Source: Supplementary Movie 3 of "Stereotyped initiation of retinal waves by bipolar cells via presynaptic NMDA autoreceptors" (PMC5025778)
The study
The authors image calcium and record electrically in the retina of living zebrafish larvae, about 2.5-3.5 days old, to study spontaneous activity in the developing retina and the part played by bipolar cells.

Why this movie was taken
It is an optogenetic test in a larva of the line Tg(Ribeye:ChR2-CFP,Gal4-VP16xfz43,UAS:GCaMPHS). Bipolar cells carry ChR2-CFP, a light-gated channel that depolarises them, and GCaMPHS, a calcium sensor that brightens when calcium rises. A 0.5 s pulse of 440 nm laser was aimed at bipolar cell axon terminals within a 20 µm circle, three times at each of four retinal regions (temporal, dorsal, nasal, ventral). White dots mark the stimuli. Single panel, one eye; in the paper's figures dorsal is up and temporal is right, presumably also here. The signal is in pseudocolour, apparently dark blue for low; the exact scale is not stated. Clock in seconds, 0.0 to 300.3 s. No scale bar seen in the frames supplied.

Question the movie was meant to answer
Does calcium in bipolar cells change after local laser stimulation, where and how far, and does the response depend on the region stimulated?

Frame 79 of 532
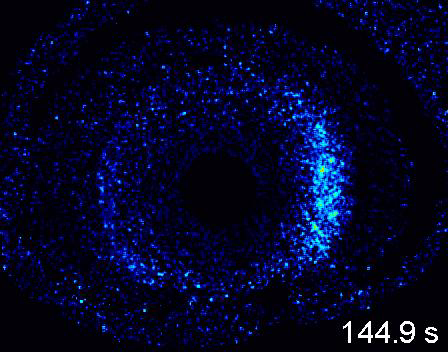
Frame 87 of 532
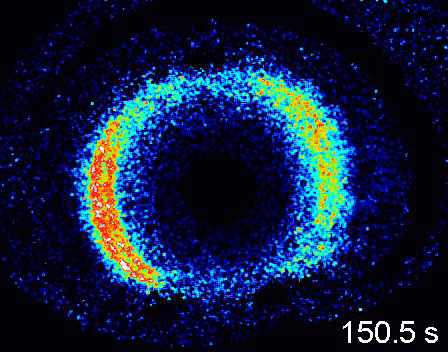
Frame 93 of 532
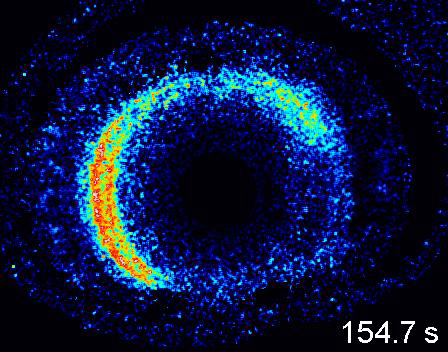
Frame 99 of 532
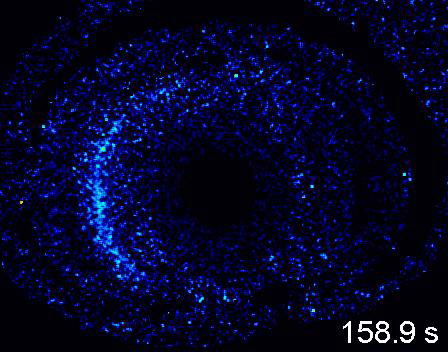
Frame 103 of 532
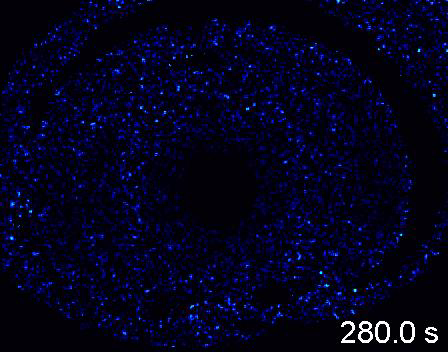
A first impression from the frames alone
Spread increases with pulse number in every region. The first pulse never gave a wide event in any of the four regions, and the third always gave the widest spread or matched it: temporal small, wide, wide; dorsal patch, patch with faint arc, wide; nasal none, faint arc, wide; ventral patch, patch, then a weak nasal arc. Repetition about 140 s apart may prime the network by potentiation, by slow ion or transmitter changes, or through the imaging and blue light themselves. Recovery from an unseen spontaneous wave before each series could look the same, because the clock skips about 120 s between pulses. The pattern is seen; priming is inference, and the trials shown may be selected.

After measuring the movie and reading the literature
Early pulses stayed local, later ones spread
In this one larval fish eye, none of the four first flashes set off an eye-wide calcium wave while three of the four third flashes did, but whether repeated flashes prime the retina is untested, and chance, slow recovery or a slowly changing recording fit at least as well.

The cause cannot be decided here: no randomised sites, varied intervals or pulse-free imaging of this larva were published. What can be counted is below.

Bipolar cells of the young zebrafish retina fire waves that sweep the inner plexiform layer. In this movie three blue pulses, about 140 s apart, were aimed at each of four regions of one eye. The reader noticed that early pulses stay local and late ones spread.

The pixels support this in part. Full-ring waves followed 0 of 4 first, 1 of 4 second and 3 of 4 third pulses. Extents were 70, 360, 360 degrees for temporal, 20, 20, 360 dorsal, 0, 20, 360 nasal and 20, 0, 60 ventral. A within-region trend test gives p=0.015, or 0.037 on full waves only, post hoc. Spread is not graded: it is small or complete. The temporal wave does not grow from pulse two to three but slows. The ventral third pulse gives nothing at its own site, only a weak nasal arc.

The other two movies have no pulses. One shows three full waves without growth, the other small waves then a large one.

The direct response at the lit site falls in temporal and ventral retina, rises a little at the third dorsal pulse and clearly rises in nasal retina. In the paper, repeated blue pulses depolarise an example cell almost equally. So opsin drive is not a general cause, but nasal aim or drive stays open.

Recovery from earlier waves has limited support: the temporal wave 140 s after another spread slowest, one against three, and 0 of 3 uncaging pulses just after a wave evoked another. Against it, dorsal and nasal second pulses failed after some 210 s of local quiet and the ventral third after some 350 s, and other series gave three waves in a row. Regional thresholds, which the paper reports, are needed too.

Pulse number is also confounded with recording time: residual tissue structure declines in 4 of 4 series and resets at the next. Whether that is drift or bleaching was not separated.

The source paper plots these trials, and in 8 of 8 non-temporal example series with a marked wave it falls on pulse three or four. The passages read never analyse order. This is the best argument for priming, weakened by selection. History-dependent spread is known as refractoriness in models of mammalian waves; I found no report of priming by repeated pulses.

Verdict: a real ordering in one larva, most likely threshold variation with chance, selection or recovery (0.55), then recording time (0.2), then priming (0.15).

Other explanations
1. Pulse-number priming or potentiation (0.15). For: 0, 1, 3 full waves of 4 by pulse; 8 of 8 non-temporal example series with a marked wave. Against: V here makes no ventral wave; T does not grow from 2 to 3; Supp Fig 8b has a wave on pulse 1, and Fig 8e T too; examples chosen.
2. Time within the recording: settling, drift, bleaching or imaging light (0.2). For: residual tissue structure in quiet frames falls with pulse number in 4 of 4 series and resets (split-half r: T .42/.19/.12, D .37/.22/.10, N .55/.27/.11, V .42/.23/.15); the rise of N direct response fits changing aim. Against: D and T sites already responded at pulse 1. F is the whole-movie mean and the display appears to hide negatives, so bleaching alone could fade that structure; drift itself was not measured.
3. Growing opsin drive (0.05). For: N direct response rises, D3 a little. Against: T and V fall; in Supp Fig 5c four 440 nm pulses about 13 s apart give nearly equal depolarisations in the example cell.
4. Spontaneous coincidence (0.03 for the full waves): 4 of 4 begin within about 1-2 s of a pulse, mean spontaneous interval 131 s. Open for the V3 nasal arc.
5. Display artefact (0.02): the full waves are plotted in Fig 2b. One-frame patches in D and V extend outside the ring and could include laser-excited CFP light, which the ChR2-negative control also lacks, so 'direct response' may not be pure calcium.

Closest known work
Nearest: PMC5025778 (source, opened) plots the same trials and explains differences by region. Left as new: only the ordering by pulse number, in one larva plus chosen examples.
PMC2098868 (Godfrey and Swindale, opened): model in which refractory period depends on recent excitation and sets wave boundaries. Same: history decides how far waves spread. Differs: cholinergic mammalian waves, no repeated stimulation.
PMC4256014 (opened): reaction-diffusion model of cholinergic waves; refractory cells limit size. Same kind, different stage and species.
PMC13449929 (opened): in preterm infants spontaneous activity depresses later evoked responses; it cites the same idea for spinal cord and retinal waves. Different tissue, seconds.
PMC4861735 (opened at search words only): review of glutamatergic waves; passages returned had nothing on history of evoked waves.
Six searches returned no report of pulse-number priming of retinal waves; they cover titles and abstracts only.

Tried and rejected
Graded spread: rejected, 12 of 12 extents are 0-70 or 360 degrees. Growing opsin drive as the general cause: not supported in T and V (falling), weak at D3, not excluded in N. A wave hidden in the clock gaps: rejected at the plotted sites by continuous Fig 2b traces; a local event elsewhere, or a wave more than 66 s before pulse 1, is not excluded. Imaging alone makes waves grow: not seen in Movie 1, which is at ceiling with falling intensity. Repeated frames: only title cards. The sector measure finds the T1 patch and all four full waves, so near-null D1, D2, N1, V1 and V2 are informative about wide waves, though D and V sectors are dim even in full waves.

